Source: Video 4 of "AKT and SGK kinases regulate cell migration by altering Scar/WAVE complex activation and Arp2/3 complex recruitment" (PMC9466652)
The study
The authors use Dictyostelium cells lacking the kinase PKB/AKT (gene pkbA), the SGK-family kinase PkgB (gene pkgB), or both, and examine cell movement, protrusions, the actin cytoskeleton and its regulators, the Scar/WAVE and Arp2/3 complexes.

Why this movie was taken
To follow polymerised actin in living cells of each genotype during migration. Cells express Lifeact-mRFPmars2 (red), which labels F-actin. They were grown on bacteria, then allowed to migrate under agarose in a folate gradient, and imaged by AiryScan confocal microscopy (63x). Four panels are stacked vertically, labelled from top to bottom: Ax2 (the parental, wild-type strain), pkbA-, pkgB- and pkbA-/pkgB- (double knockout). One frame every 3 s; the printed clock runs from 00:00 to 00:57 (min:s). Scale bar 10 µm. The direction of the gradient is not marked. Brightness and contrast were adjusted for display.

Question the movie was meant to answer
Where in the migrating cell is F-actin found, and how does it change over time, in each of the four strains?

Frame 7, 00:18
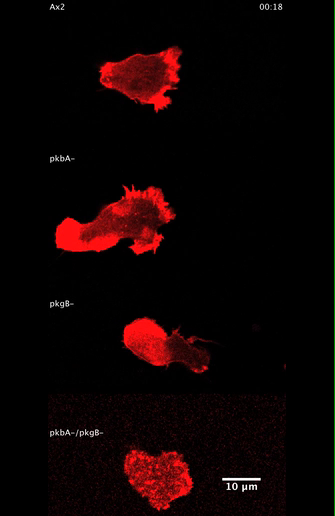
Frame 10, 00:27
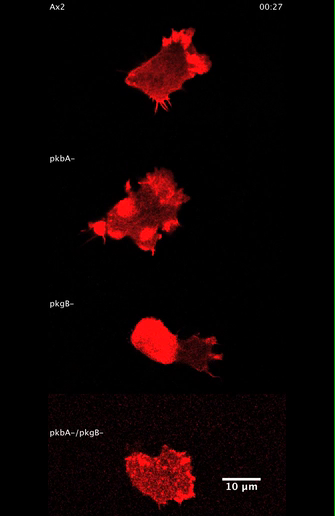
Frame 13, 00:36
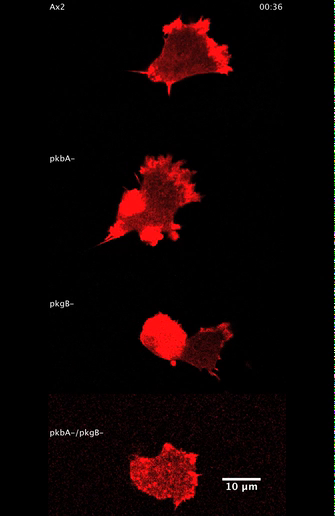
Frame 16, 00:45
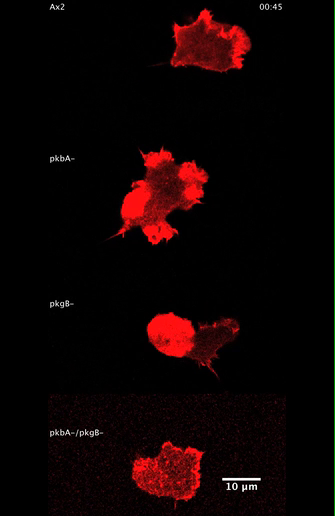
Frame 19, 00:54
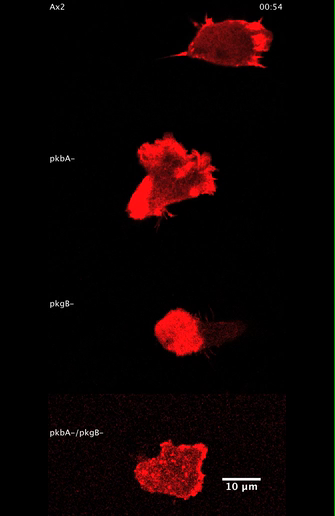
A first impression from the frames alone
A former front site seems to become the cell's new rear while staying almost fixed on the substrate. Frames: a dense Lifeact arc lies on the upper flank at 00:09-00:12. A faint patch at nearly the same place appears by 00:15-00:18, rounds up by 00:21-00:27 and grows into the largest bright mass. I estimate it drifts only about 3-4 µm between 00:15 and 00:42 while the front moves well past it. The original tail knob shrinks meanwhile, and by 00:48-00:57 this mass is the rear. Inference: the rear may be re-founded at a site the body passes over, rather than the old tail simply being dragged in. That could be a change of front to rear identity, an adhesion-anchored thickening, or cytoplasm pooling there as the old tail empties. The notes describe the mass but not its fixed position or its later role.

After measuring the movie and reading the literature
One lingering actin patch becomes the cell's rear
In one crawling amoeba lacking the kinase PKB/AKT, one of three slow-moving actin patches near its front lobes ended up as the cell's back end as the body crept past it; what held it back was not tested.

The decisive tests are missing: no adhesion, myosin, Ras or Scar marker in this cell, no z-stack and no second Lifeact recording of a pkbA- cell. What follows is one cell's history.

The cell starts with a large bright rear and an actin-rich front that spreads along the upper flank at 00:09-00:12. By 00:18 a compact patch lies about 3 µm inward and rearward of that arc. Its footprint overlaps the arc, but the signal dips at 00:15 before rising, so direct descent is unproved. The patch is slow rather than fixed: 8.1 µm while the cell centre moves 19.2 µm. The share of the cell behind it falls from 57% to 8%, and it is the rear at the end. The margin beside it nearly stalls for about 18 s, but the rear as a whole does not. Puncta failed as substrate landmarks, so stage drift was not excluded independently.

Two other patches lagged too. The lower moved 1.4 µm against the cell's 10.2 and then dissolved; the right one moved 2.1 µm against 8.9 and was still near the front's lower side at the end. So 1 of 3 became the rear. Any slow patch in a moving cell is overtaken, and that alone may explain the outcome.

I favour actin that is slow to disassemble or release beside a former front, at about even odds. A new ventral patch is the main rival: Figure S3A shows free and rimmed patches in other pkbA- cells, although the Arp2/3 images of pkbA- cells show none. Focus did not jump at the patch's birth, but clipping prevents any measure of thickness or amount. Scar/WAVE patches are not longer-lived in pkbA-, so lasting Scar activity is unlikely. The Ax2 cell's smaller tufts were drawn in sooner, one cell only. An identity switch from front to rear is untested.

The source paper already marks this mass with arrows at 18 and 27 s in Figure 3A, calls pkbA- actin static, and suggests poor detachment; Figure S3 counts rear or body accumulation in 88% of 17 pkbA- cells. Stalled pseudopods and stationary actin foci are known in Dictyostelium. What is left is the slow drift measured here and the fate of one mass. Tracking patches in the authors' unclipped recordings would show whether that fate is common.

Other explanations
1. New ventral actin patch (wave or cup-like domain) beside the old arc: 0.2. For: small round start after a dip, then expansion; Fig. S3A shows free interior patches in cells 5-7 and rimmed ones in cell 8. Against: filled, no travelling ring here; waves contain Arp2/3 (PMC2851664, abstract only), yet the 4 pkbA- cells in Fig. S4B and the one in Fig. 4A show Arp2/3 mainly at fronts with no such patch.
2. Thickness, cytoplasm pooling or focus: 0.15. For: rear brightening in frames 1-4 (saturated share 0.09 to 0.37); rounded rear. Against: steady dim-interior level at birth, sharp edges, most growth after the tail has emptied. The weaker interior contrast in Video 5 (1.15-1.35 against 1.3-2.0) comes from another cell and clipped data.
3. Front-to-rear identity switch: 0.1, untested; no marker.
4. Old tail material as the origin: 0.05; dim cytoplasm separates them at birth, although tail remnants may join at frames 16-18.

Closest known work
PMC9466652 (source; passages and figures opened) is nearest: same cell, same mass, called static, with poor detachment proposed. Left as new: only the measured slow drift and the fate of this one mass.
PMC7877599 (opened, passages): in ten of ten Dictyostelium pseudopods F-actin declines, extension stops, the pseudopod stays stationary 4-20 s, then loses Ras-GTP and Rap-GTP and gains myosin before retraction. Same: a former front retires in place. Differs: here actin persists and grows.
PMC9197732 (review, opened, passages): ventral actin foci stationary on the substrate, traction anchorage, lifetime 15-20 s. Differs: small dots, not a several-µm mass.
PMC10983970 (opened, passages): paxillin adhesions; nothing matching.
PMC2851664 and PMC4598863 (search abstracts only): ventral actin waves; formin-derived rear cortex.

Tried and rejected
Strict immobility: rejected. Exact coincidence with the arc: rejected, offset about 3 µm and a dip. Stall of the whole rear on the mass: not found. Puncta as substrate landmarks: failed, matches near chance. Every slow patch becoming rear: rejected, 1 of 3. Old tail as origin: not supported. Repeated frames: none, consecutive differences all 5.1-6.3. Amount of actin: not measurable, clipped. A check cut the cell at y=163 from frame 11; centroids redone in a check. The automatic linker did not link the third patch; it was followed by position in a check.

